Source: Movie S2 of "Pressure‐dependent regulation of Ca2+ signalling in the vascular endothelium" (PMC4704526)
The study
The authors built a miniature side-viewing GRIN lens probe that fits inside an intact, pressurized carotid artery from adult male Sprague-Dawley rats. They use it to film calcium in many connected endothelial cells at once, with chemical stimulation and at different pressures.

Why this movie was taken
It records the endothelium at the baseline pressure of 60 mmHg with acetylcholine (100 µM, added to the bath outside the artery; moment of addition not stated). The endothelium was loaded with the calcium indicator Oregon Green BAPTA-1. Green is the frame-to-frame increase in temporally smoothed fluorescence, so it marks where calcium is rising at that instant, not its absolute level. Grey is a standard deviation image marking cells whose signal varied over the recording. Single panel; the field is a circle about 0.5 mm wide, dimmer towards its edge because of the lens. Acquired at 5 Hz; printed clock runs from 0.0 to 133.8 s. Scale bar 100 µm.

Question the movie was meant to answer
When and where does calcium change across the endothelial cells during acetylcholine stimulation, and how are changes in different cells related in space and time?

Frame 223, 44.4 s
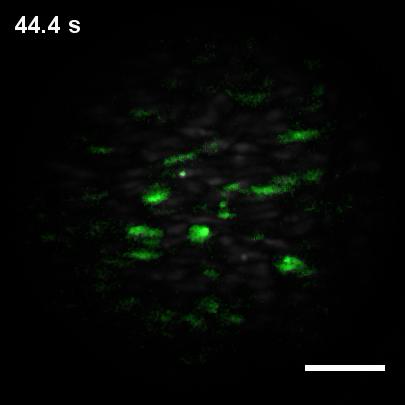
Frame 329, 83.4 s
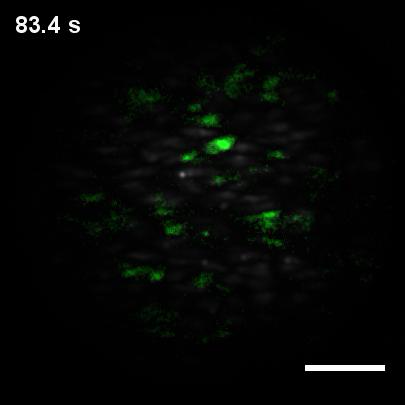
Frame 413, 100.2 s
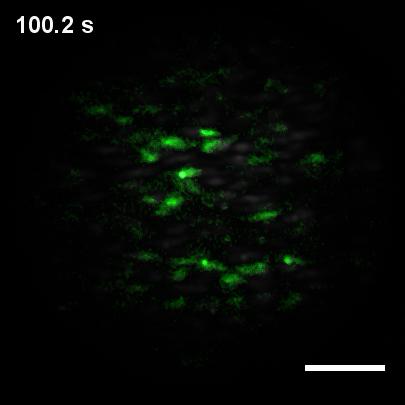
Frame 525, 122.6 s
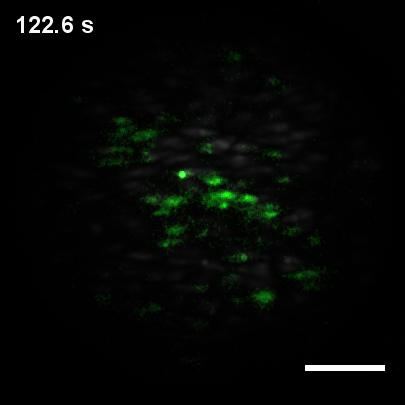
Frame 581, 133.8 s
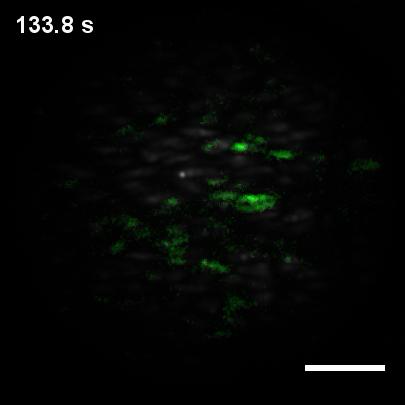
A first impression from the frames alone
A fast cell runs down by dropping beats, then fires only when a slower cell below it fires. In the kymograph the upper site fires about every 3-4 s up to about 85 s. Its intervals then jump to about 6-7 s, nearly twice the earlier value, return to about 4 s for two cycles, and lengthen again. Near 88 s a rise appears just below the site without reaching it, as if one beat failed. From about 106 s its weak rises coincide with those of the large upper-central cell about 60 µm away (near 106, 112, 118, 124 and 129 s), although the two ran at different rates before. Beat skipping (release failing on alternate cycles while stores or receptors recover) is a different kind of run-down from gradual slowing. The late one-to-one match could mean the weakened site responds only when a neighbour adds a signal.

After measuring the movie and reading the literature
The fast cell fades; neighbours fill its place
In one artery recording, a fast-pulsing lining cell that seemed to skip a beat and then obey a slower neighbour actually kept its 3–4 second rhythm with weaker pulses until about 104 seconds, and three of the five later pulses at that spot clearly belonged to another cell beside it.

Endothelial cells given acetylcholine release calcium in repeated pulses. From one line of pixels the first reader proposed that a fast cell dropped beats and later fired only when a slower cell about 60 µm away fired. Whether one cell drives another cannot be tested in this movie; what was counted follows, for one site in one artery.

The fast cell pulses every 3.0–4.0 s. The clock jumps from 58 to 76 s. Afterwards 7 of 7 intervals are 3.2–4.0 s up to 103.6 s. The beat thought to be missing near 88 s is there, weakly, and is brightest on the cell. I tested spill from neighbours: in 100 frames between beats, many with neighbours equally active, the cell's core never passed 3.2, against 19.4 at 88.8 s. Against this, its shape matches earlier beats poorly (r 0.38). Fading is uneven: one very weak beat, recovery, then another weak one. Across 117 sites, doubled intervals are rare.

The later, slower pulses are mixed in origin. Of five, three peak on a second cell about 15 µm away (r 0.89–0.94 to that cell, -0.1 to 0.1 to the fast cell), one is mixed, and one at 128 s peaks on the fast cell. The fast cell's own rhythm is not seen after 104 s. Thus 'fires only when the slower cell fires' is largely two cells read as one. Drift does not explain it. Unmixing leaves weak late signal on the fast cell, so total silence is not shown.

The second cell does keep step with the slower cell for five beats. In the field, 14 of 115 sites match at least four of these beats, an ordinary number; but 8 match all five, the joint highest of 29 shifts. A shared period near 5.5 s is the simpler reading; coupling remains open. Late near and far pairs hardly differ in locking (0.63 and 0.58, random 0.44).

Fading sites (24 of 117) cluster more than chance, but shared cells or local focus could cause this. Why they fade is untested.

The paper reports asynchronous oscillations for this movie; figures 1, 4, 5, 6 and 7 show no comparably long trace. The nearest paper, from the same preparation, describes decoupled oscillations with small linked groups; HeLa cells show damped and sustained types. Nothing is left that is clearly new. The other two movies are too short to repeat it.

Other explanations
Beat skipping in A: against, 7 of 7 intervals single and the weak 355 rise passes the spill test. For, 355 shape match r 0.38, and amplitude recovers at 371 after the weak beat, so partial failure of one release is possible. In the field only 6 isolated doubled intervals at 117 sites, no peak at ratio 2 of 1424 ratios. About 0.05.
A gated by B after 106 s: against, 3 of 5 rises are L, not A. For, the one rise that does peak on A (553) lies within 4 frames of B's 557. About 0.05.
L and other patch cells locked to B: for, all-5 matches joint highest at zero shift, L vector strength 0.96 (only 3 phases); against, at least-4 count ordinary, and near pairs are barely more locked than far pairs late (0.63 vs 0.58; random 0.44). About 0.3; this is a different claim from the reader's.
Drift: patch activity maps move at most 0.35 px. About 0.02.
Local focus or display change: grey image changes at the jump, but B stays at 180-200 until about 504 and L rises. Fading sites are nearer the centre than others (median 85 vs 116 um), not at the dim rim. Not excluded; about 0.1 as the cause of fading.

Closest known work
PMC4836367 (opened), nearest: same preparation and ACh; after the first waves activity decouples and does not synchronize, but small groups stay linked with changing direction. Same: asynchronous oscillation with local links. Left over here: one fading cell beside one that strengthens. PMC3903530 (opened): HeLa cells with histamine split into sustained and damped calcium spikes; same fading in only some cells, different cell and agonist. PMC5345132 (opened): rat carotid, 93.5% of cells oscillate, about 0.24 Hz; similar rate. PMC4704526 is the source (opened).

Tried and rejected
My earlier wording that the late match to B is plain chance: narrowed, because the all-5 count is joint highest at zero shift; the A box's own late count is 4 of 6 at zero shift and 5 of 6 at -2, with 0-2 at most larger shifts. 'L grew as A faded': narrowed to recovery, since L began at 61, fell to 5-28 and returned to 52-66. Doubled intervals over the field: 6 isolated, no peak at 2. NMF unmixing keeps weak A-like rises at 355 and 429 and also late ones (21, 28, 33, 27 at 442, 506, 532, 553), so it does not by itself remove A. S1 event detection too noisy and short. First NMF call failed on a library argument.

